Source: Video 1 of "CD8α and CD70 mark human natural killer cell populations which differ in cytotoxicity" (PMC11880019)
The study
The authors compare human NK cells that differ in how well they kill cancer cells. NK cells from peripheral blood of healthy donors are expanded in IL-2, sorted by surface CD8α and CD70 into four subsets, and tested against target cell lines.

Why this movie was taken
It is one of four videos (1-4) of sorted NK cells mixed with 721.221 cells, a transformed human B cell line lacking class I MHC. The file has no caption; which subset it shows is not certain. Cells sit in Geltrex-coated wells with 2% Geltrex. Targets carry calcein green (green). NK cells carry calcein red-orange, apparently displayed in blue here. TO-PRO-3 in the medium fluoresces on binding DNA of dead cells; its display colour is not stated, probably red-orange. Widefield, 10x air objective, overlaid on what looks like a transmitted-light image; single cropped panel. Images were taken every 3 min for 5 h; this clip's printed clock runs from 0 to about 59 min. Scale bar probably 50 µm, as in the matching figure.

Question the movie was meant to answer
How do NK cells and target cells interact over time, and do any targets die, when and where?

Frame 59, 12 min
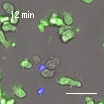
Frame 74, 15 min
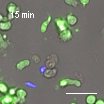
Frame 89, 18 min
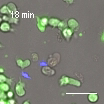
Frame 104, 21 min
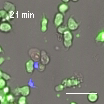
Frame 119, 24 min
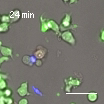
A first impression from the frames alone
Victims of the same NK cell diverge: one stains strongly for DNA, others remain nearly unstained ghosts. Frames: the first two B cells lose calcein within about 6 min of each other, yet only one body becomes strongly TO-PRO-3 tinted, convincingly from about 21 min and increasing to 53 min. The third victim's ghost has little tint 12-15 min after its loss, and the pale two-lobed remains are still weak at 56 min. Established: the much smaller calcein can escape through lesions that admit other dyes slowly. Inference: a single killer may deliver different injuries in succession, perhaps a larger perforin dose first, or targets may differ in membrane repair or DNA retention. Body swapping and widefield focus limit identity, but having only one strong body among at least three calcein-poor ones does not depend on exact identity.

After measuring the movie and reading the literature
One killed cell stains, its neighbours hardly do
Of at least three target cells killed one after another by the same natural killer cell, all lost their green dye but only one took up much DNA-staining death dye within an hour; in a longer clip three of four pale dead cells that could be followed stained slowly and one did not.

First, what cannot be tested: no perforin, caspase or lesion-size readout exists, the files are colour overlays, and the main clip ends at 59 min. The cause of the unequal staining is therefore untested.

A blue NK cell kills three green B cells; calcein is gone by 6, 12 and 24 min. One of at least three resulting bodies turns red. Its tint passes threshold at 15 min, drops below at 18, and climbs from 21 min to a peak of 40 at 53 min, against a noise ceiling near 4. At 36-44 min a second body reads 5-8 and the third victim's ghost 1-4; pale remains read 6-9 at 59 min. The observation holds for one killer in one clip. The strong body is probably the first victim, but the second is lost in an overlap. Residual green lowers the pale values, and by red-minus-blue the pale remains (9-10) are no brighter than old debris (11), so their late staining is unproven.

Unequal victims recur in 2 of 3 other movies. In Video 4 early victims tint within 9-15 min while two of five bodies remain weak at 50 min. In Video 3 one victim is red early and others are grey. Video 2 has only untinted victims, possibly masked by green.

Hit order does not explain this consistently: Video 4 is compatible, but in Video 3 the authors' victim 2 is red while victim 1 is grey. The falling-dose idea has little support here, though granule loss during serial killing of this target is published.

A variable staining rate fits better. In Video 3, three of four followed pale bodies stain slowly: the isolated third victim goes from -17 at 24 min to 22 at 93, another from 14 to 29, a third from 3 to 17; the fourth stays flat over 27 min. Against a simple lag, none reaches the early red victim or pre-dead cells, and part of the third victim's rise is fading green, since red-minus-blue was already 7-11 at 24-36 min and rose to 32. Slow staining (55%) and lasting differences in injury (20%) both remain open.

The paper draws grey death before red death (Fig 5A) and shows this movie to 24 min as CD8α-CD70- cells (Fig 5B), but measures no dye uptake per victim. Purified-perforin work already reports lesions not seen by propidium iodide. What is left as new is a descriptive contrast among victims, a modest new case of a known kind. Raw TO-PRO-3 images over the full 5 h would separate slow from permanently different victims.

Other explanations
1. Falling perforin dose with hit order, about 15%. Test needed: tint by hit order, and secreted perforin. The first came out against in Video 3 (the paper's victim 2 is red, R-G 72 at 21 min, while victim 1 is grey), is compatible in Video 4 (the first two victims tinted by 9-15 min) and in the main clip if red = V1. Perforin is not imaged. Published granule loss makes it plausible.
2. Stably different injury or death mode, including target-side repair or DNA state, about 20%. For: the flat body in Video 3 (1 of 4), two weak bodies of five in Video 4, and Video 3 victim 2 going red while still yellow-green. Against: 3 of 4 followed pale bodies do stain. Needs longer follow-up and reporters; not available.
3. Optics, residual green or overlay scaling as the whole explanation, about 5-10%. Against: tint 40 versus noise 4; pale ghosts are sharp while the red body is the blurrier one; the same measure finds pre-dead red cells. For: residual green and debris do bias weak bodies.
4. Weak bodies are blebs without DNA: possible for the pale lobe; less so for V3 and the full-sized Video 3 and 4 ghosts.

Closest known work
Nearest opened: PMC1828617, IL-2-activated human NK cells serially killing 221 cells with loss of perforin and granzyme B; same killer and target type. Left as new here: only the descriptive unequal DNA-dye staining of victims of one killer, in passages read not reported there.
PMC6122987 (opened): repeated stimulation lowers secreted perforin; on coated slides, not victim staining.
PMC5216932 (opened): slow FasL and rapid granule killing; adherent targets, reporters.
PMC3171411 (opened): perforin lesions can escape propidium iodide detection, possibly through repair; purified perforin.
PMC10533871 (opened): γδ T serial killers mainly use granzyme B; different effector.
PMC3945532 (opened): death scored by calcein decrease plus blebbing or swelling.
PMC6092488 (opened): granzyme versus caspase reporters; points to serial killing as future use.
Prager 2019 and Choi & Mitchison 2013 were seen only as titles in reference lists; the PMC ids tried from memory or list could not be opened, so they may already contain part of this.

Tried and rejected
- Noise and repeated frames as source of the red body: rejected.
- Strict 'first hit is strongest': against in Video 3.
- Focus as sole cause: pale ghosts are the sharper bodies.
- 'Untinted at 21-47 min' for Video 3 victim 3: withdrawn after denser tracking; R-B shows weak tint or yellow cast from 24 min.
- 'Pale remains are rising at the end' of the main clip: withdrawn as evidence; one late R-G value, R-B no higher than debris.
- V2 identity through the overlap: not recoverable.
- Video 2 as negative: residual green (ghost R-G -9 to -15) could mask weak dye.

